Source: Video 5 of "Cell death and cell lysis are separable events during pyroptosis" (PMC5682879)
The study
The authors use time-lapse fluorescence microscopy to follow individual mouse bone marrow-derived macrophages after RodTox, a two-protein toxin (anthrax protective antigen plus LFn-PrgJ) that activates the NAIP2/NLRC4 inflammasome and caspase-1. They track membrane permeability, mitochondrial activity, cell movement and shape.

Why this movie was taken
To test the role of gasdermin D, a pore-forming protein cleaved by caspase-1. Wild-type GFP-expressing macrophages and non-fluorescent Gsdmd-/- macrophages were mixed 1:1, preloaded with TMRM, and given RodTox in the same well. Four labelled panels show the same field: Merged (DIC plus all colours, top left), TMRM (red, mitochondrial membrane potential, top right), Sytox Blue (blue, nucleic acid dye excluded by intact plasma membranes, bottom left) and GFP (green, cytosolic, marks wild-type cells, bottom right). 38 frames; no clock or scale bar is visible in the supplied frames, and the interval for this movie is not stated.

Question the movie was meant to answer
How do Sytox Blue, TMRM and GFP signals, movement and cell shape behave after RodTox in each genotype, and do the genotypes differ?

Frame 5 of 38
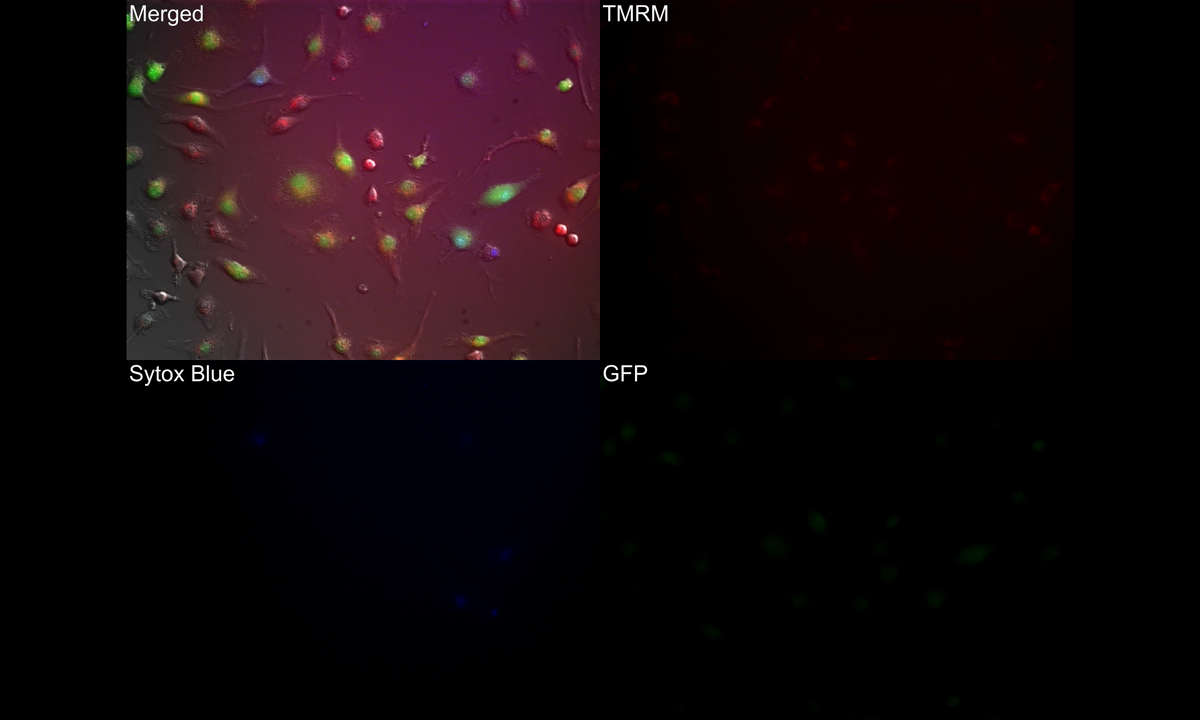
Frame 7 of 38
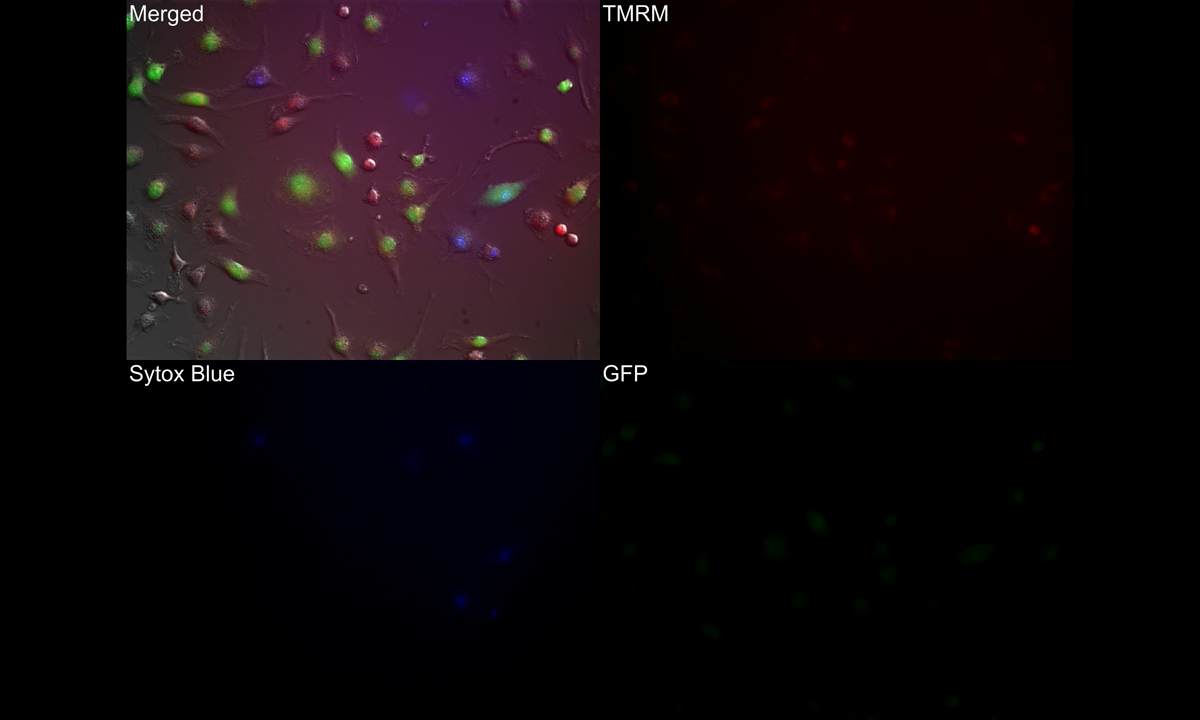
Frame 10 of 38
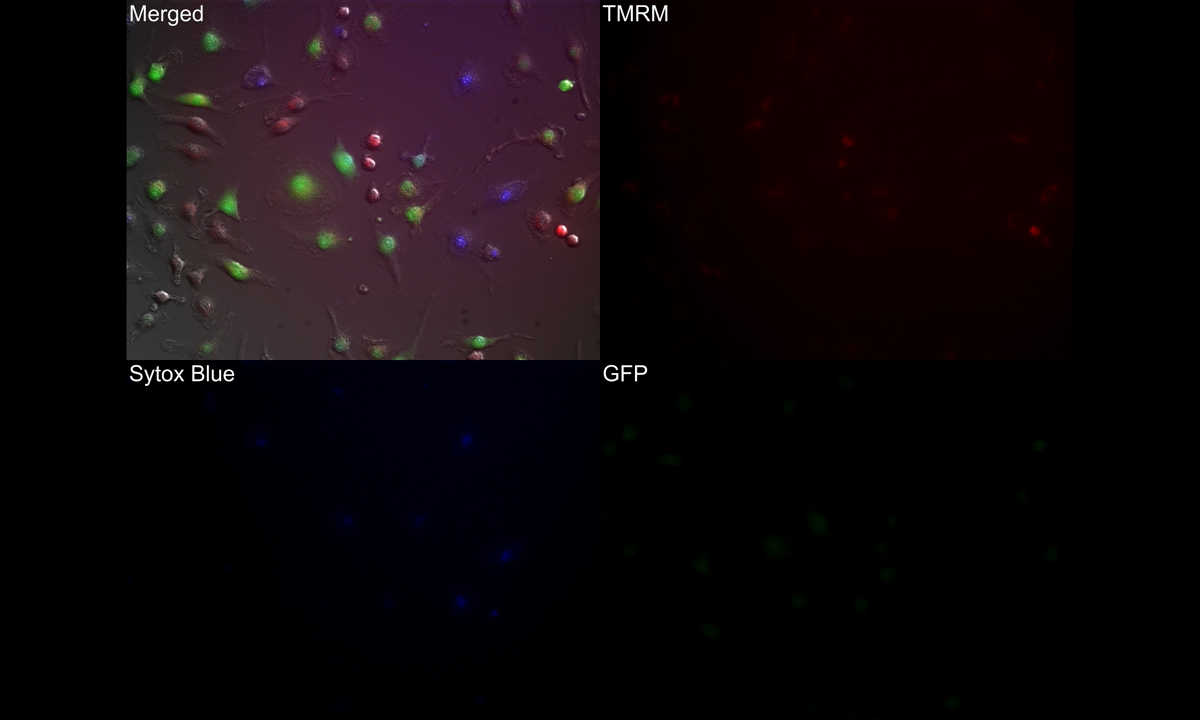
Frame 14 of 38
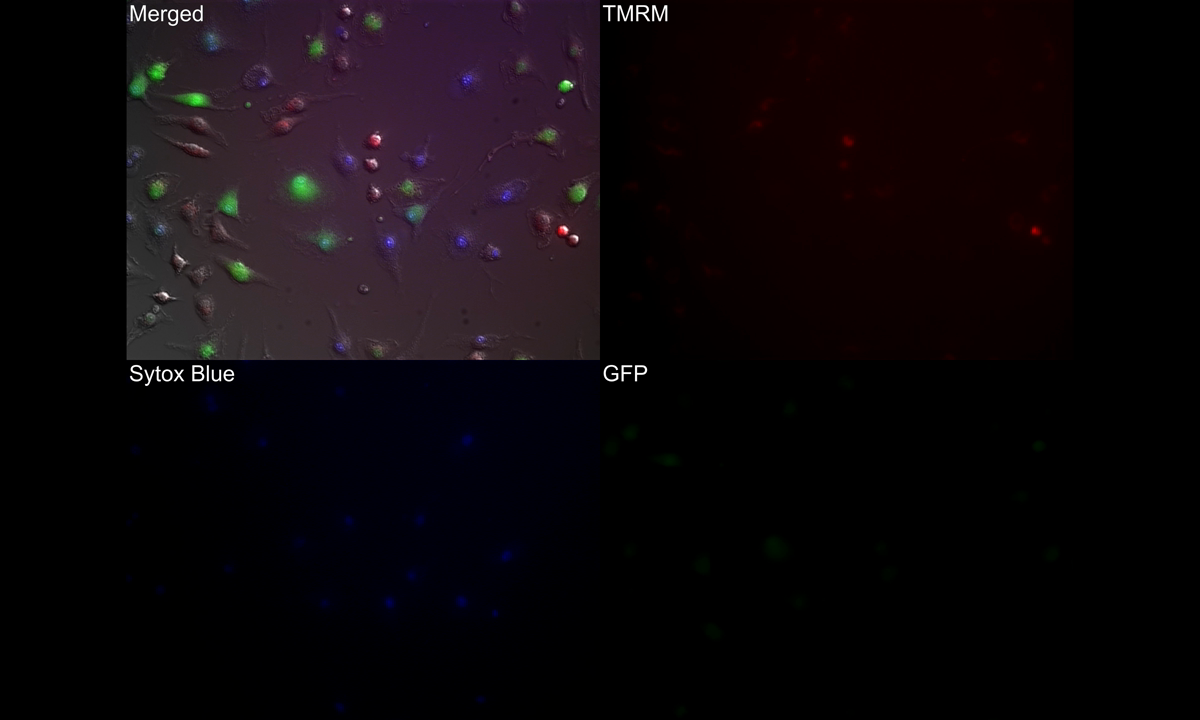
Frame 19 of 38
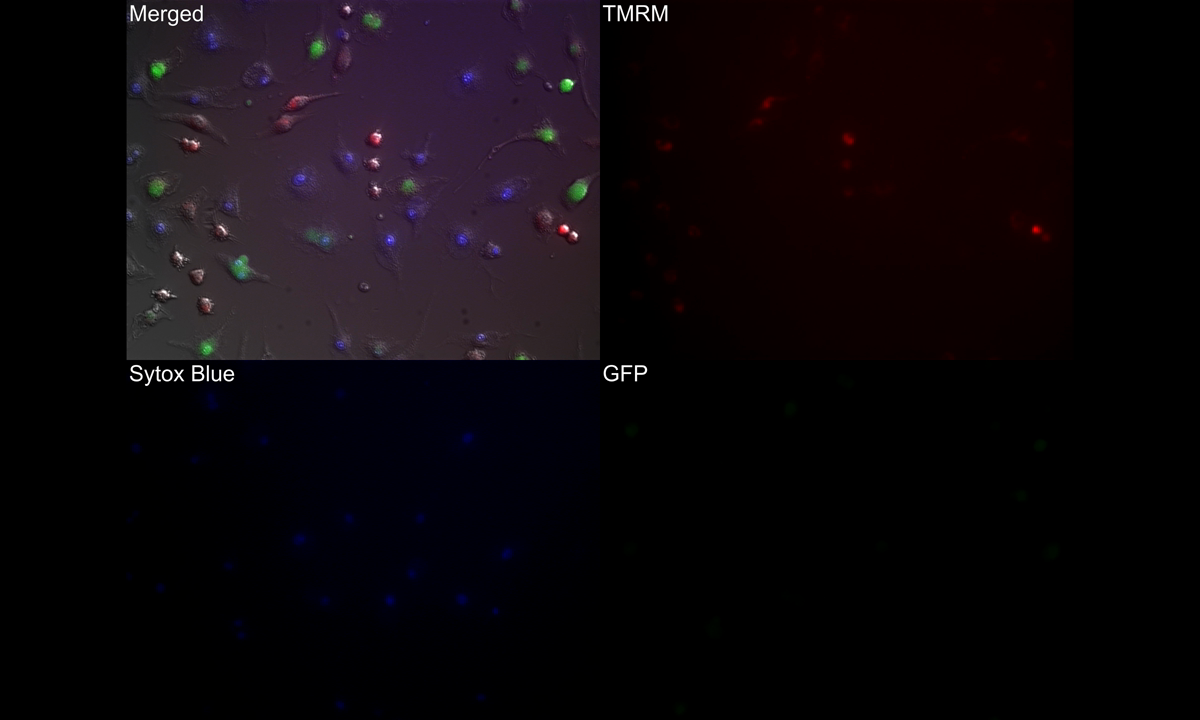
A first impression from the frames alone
The knockouts singled out for an early TMRM rise are the same three that later lose TMRM. Seen: one cell of the adjoining pair is already brighter by frames 5-7. By frame 10 the notes single out the pair and the trio's end cell as brightened. These three are the only knockouts reported to lose most TMRM (end cell about frames 29-34, pair about 34-38), and most later-rising knockouts are still bright at the end. Inference: the rise may start a timed, two-phase programme, with gain of signal, a long plateau, then mitochondrial failure. If so, the bright contracted knockouts at the end are not resistant but earlier in the same sequence. The end cell falls before the pair although one pair cell rose first, so any timer is loose. All three were rounded at the start, so starting shape is a confounder.

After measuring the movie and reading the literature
Dye fades first in some early-brightening knockouts
Of 17 gasdermin D-deficient macrophages that brightened with a mitochondrial dye, three later faded; two of these had brightened early and one at an ordinary time, so an early rise is linked to fading in this one movie but does not fix when it happens.

The tests that would decide this cannot be run: longer recording, rounded knockouts without toxin, a caspase reporter, or a second TMRM movie (none of four has one). What follows is three falling cells in one field.

Macrophages without gasdermin D cannot die by the usual pore, but many here round up, shrink and bleb, and their mitochondrial dye brightens. The first reader proposed that the three earliest to brighten are the three that later fade.

The fading is real. Three of 17 brightening knockouts fall to 8-16% of peak; the other 14 stay at 85-100%. Neighbours keep brightening and empty spots are flat, so this is not bleaching.

The early rise holds for 2 of 3. The trio's top cell and the pair's left cell reach half-rise at frame 13, but the pair's right cell only at frame 22; at frame 10 it reads 23 against its neighbour's 105. Yet the pair ends together. One gentle early riser never fades.

Is the link only because early risers are watched longest? Comparing each faller with cells that had already risen by then, fallers still rose earlier (p = 0.007 or 0.014; 0.010-0.067 if one pair cell is dropped). All falls came 15-20 frames after half-rise, unlikely under a constant chance (p = 0.002). These tests are post hoc and treat neighbours as independent. Against a strict timer, 4 of 7 cells followed 15 frames had not fallen. Ten of the 14 unfaded cells were watched for less than that, so their fate is unknown.

Rise need not cause fall: earlier activation or poor starting health could bring both forward. The fallers have the three highest DIC edge scores at frame 1 among 12 cells, so starting shape is not excluded, although the trio's other compact cells rose late and stayed bright.

'Mitochondrial failure' is also unproven. Faded knockouts return to about their starting level (12-16), not the 1-3 of dead wild-type cells. The pair takes up no Sytox; the trio cell shows a faint late signal.

The source paper reports a 'transient increase' and suggests apoptosis, while stating that TMRM was not lost. Its Figure 6b nevertheless plots rises and falls; S1 and S2 do not show TMRM. PMC7190276 reports potential loss in Gsdmd-/- cells within 30 minutes. What is left as new is small: a rough lag, a loose association, and a warning that the recording is too short to call bright cells resistant.

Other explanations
1. Common cause: some cells were activated, or were unhealthy, earlier, so both rise and fall come early without the rise causing anything. Fits the 3 of 17; cannot be separated from a timer here. About 45%, overlapping the best explanation.
2. Starting shape. I first thought this was excluded. FOR: the three fallers have the three highest DIC edge scores at frame 1 among 12 cells measured (25-34 against 3-16). AGAINST: trio middle and bottom look compact at frame 1, score 11-12, half-rise at 30 and 26, and do not fall. The score is affected by uneven light and neighbours. Not excluded; about 30% as a contributor.
3. Shared local cue or sister-cell lineage for the pair. FOR: they end together despite different rises. AGAINST: one pair only; left declines first. About 25%.
4. Loss of only the extra signal, refocus or dye redistribution, not full depolarisation. FOR: end level equals starting level, above dead WT. AGAINST: cells are still compact. About 25%.
5. Observation-time bias alone. FOR: ten of 14 were watched under 15 frames after half-rise. AGAINST: the risk-set and constant-chance tests. About 15%.
6. Bleaching, illumination or tracking artefact. AGAINST: neighbours still rise, empty spots flat, fall visible by eye. Under 5%.

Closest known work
Nearest: PMC5682879 itself (opened): same movie; reports the transient rise and plots falls in Fig. 6b. Left as new: only the per-cell lag, the follow-up limit and the onset association (3 falls).
Nearest other: PMC7190276 (opened passages): Gsdmd-/- BMDMs lose mitochondrial potential by 30 min after inflammasome activation, and Bid is required for the mitochondrial damage. Same endpoint; poly(dA:dT), MitoTracker at 30/60 min; no prior rise in the passages read.
- PMC6505044 (opened passages): caspase-1 to Bid-caspase-9-caspase-3 apoptosis without GSDMD; TMRM by flow cytometry.
- PMC6294780 (opened passages): GSDMD-/- cells keep TMRM after LPS transfection during imaging; different inflammasome.
- PMC7408007 (opened; searched terms found no TMRM passage): caspase-1/8 to caspase-3/7 when GSDMD is impaired.
- PMC5542441, PMC5830643 (abstracts only): caspase-8 apoptosis below NLRC4.

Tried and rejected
- Simple centroid tracking of pair right: replaced by the two-Gaussian fit.
- 'All three rose early': rejected, 2 of 3.
- Observation-time bias as the whole reason: my first reading, made unlikely by the risk-set test.
- Starting roundness excluded: my first reading, withdrawn after the DIC score.
- Global dimming or bleaching: rejected.
- WT-like permeabilisation as cause of the fall: no Sytox gain in the pair; the trio top cell has a faint late signal (8 against 26-47 in dead WT) appearing as its TMRM finishes falling, which goes against the paper's 'not permeable' for 1 cell.
- Repeat in other movies: no TMRM.
- Searches for a TMRM rise before depolarisation and for neighbour synchrony gave no closer match.

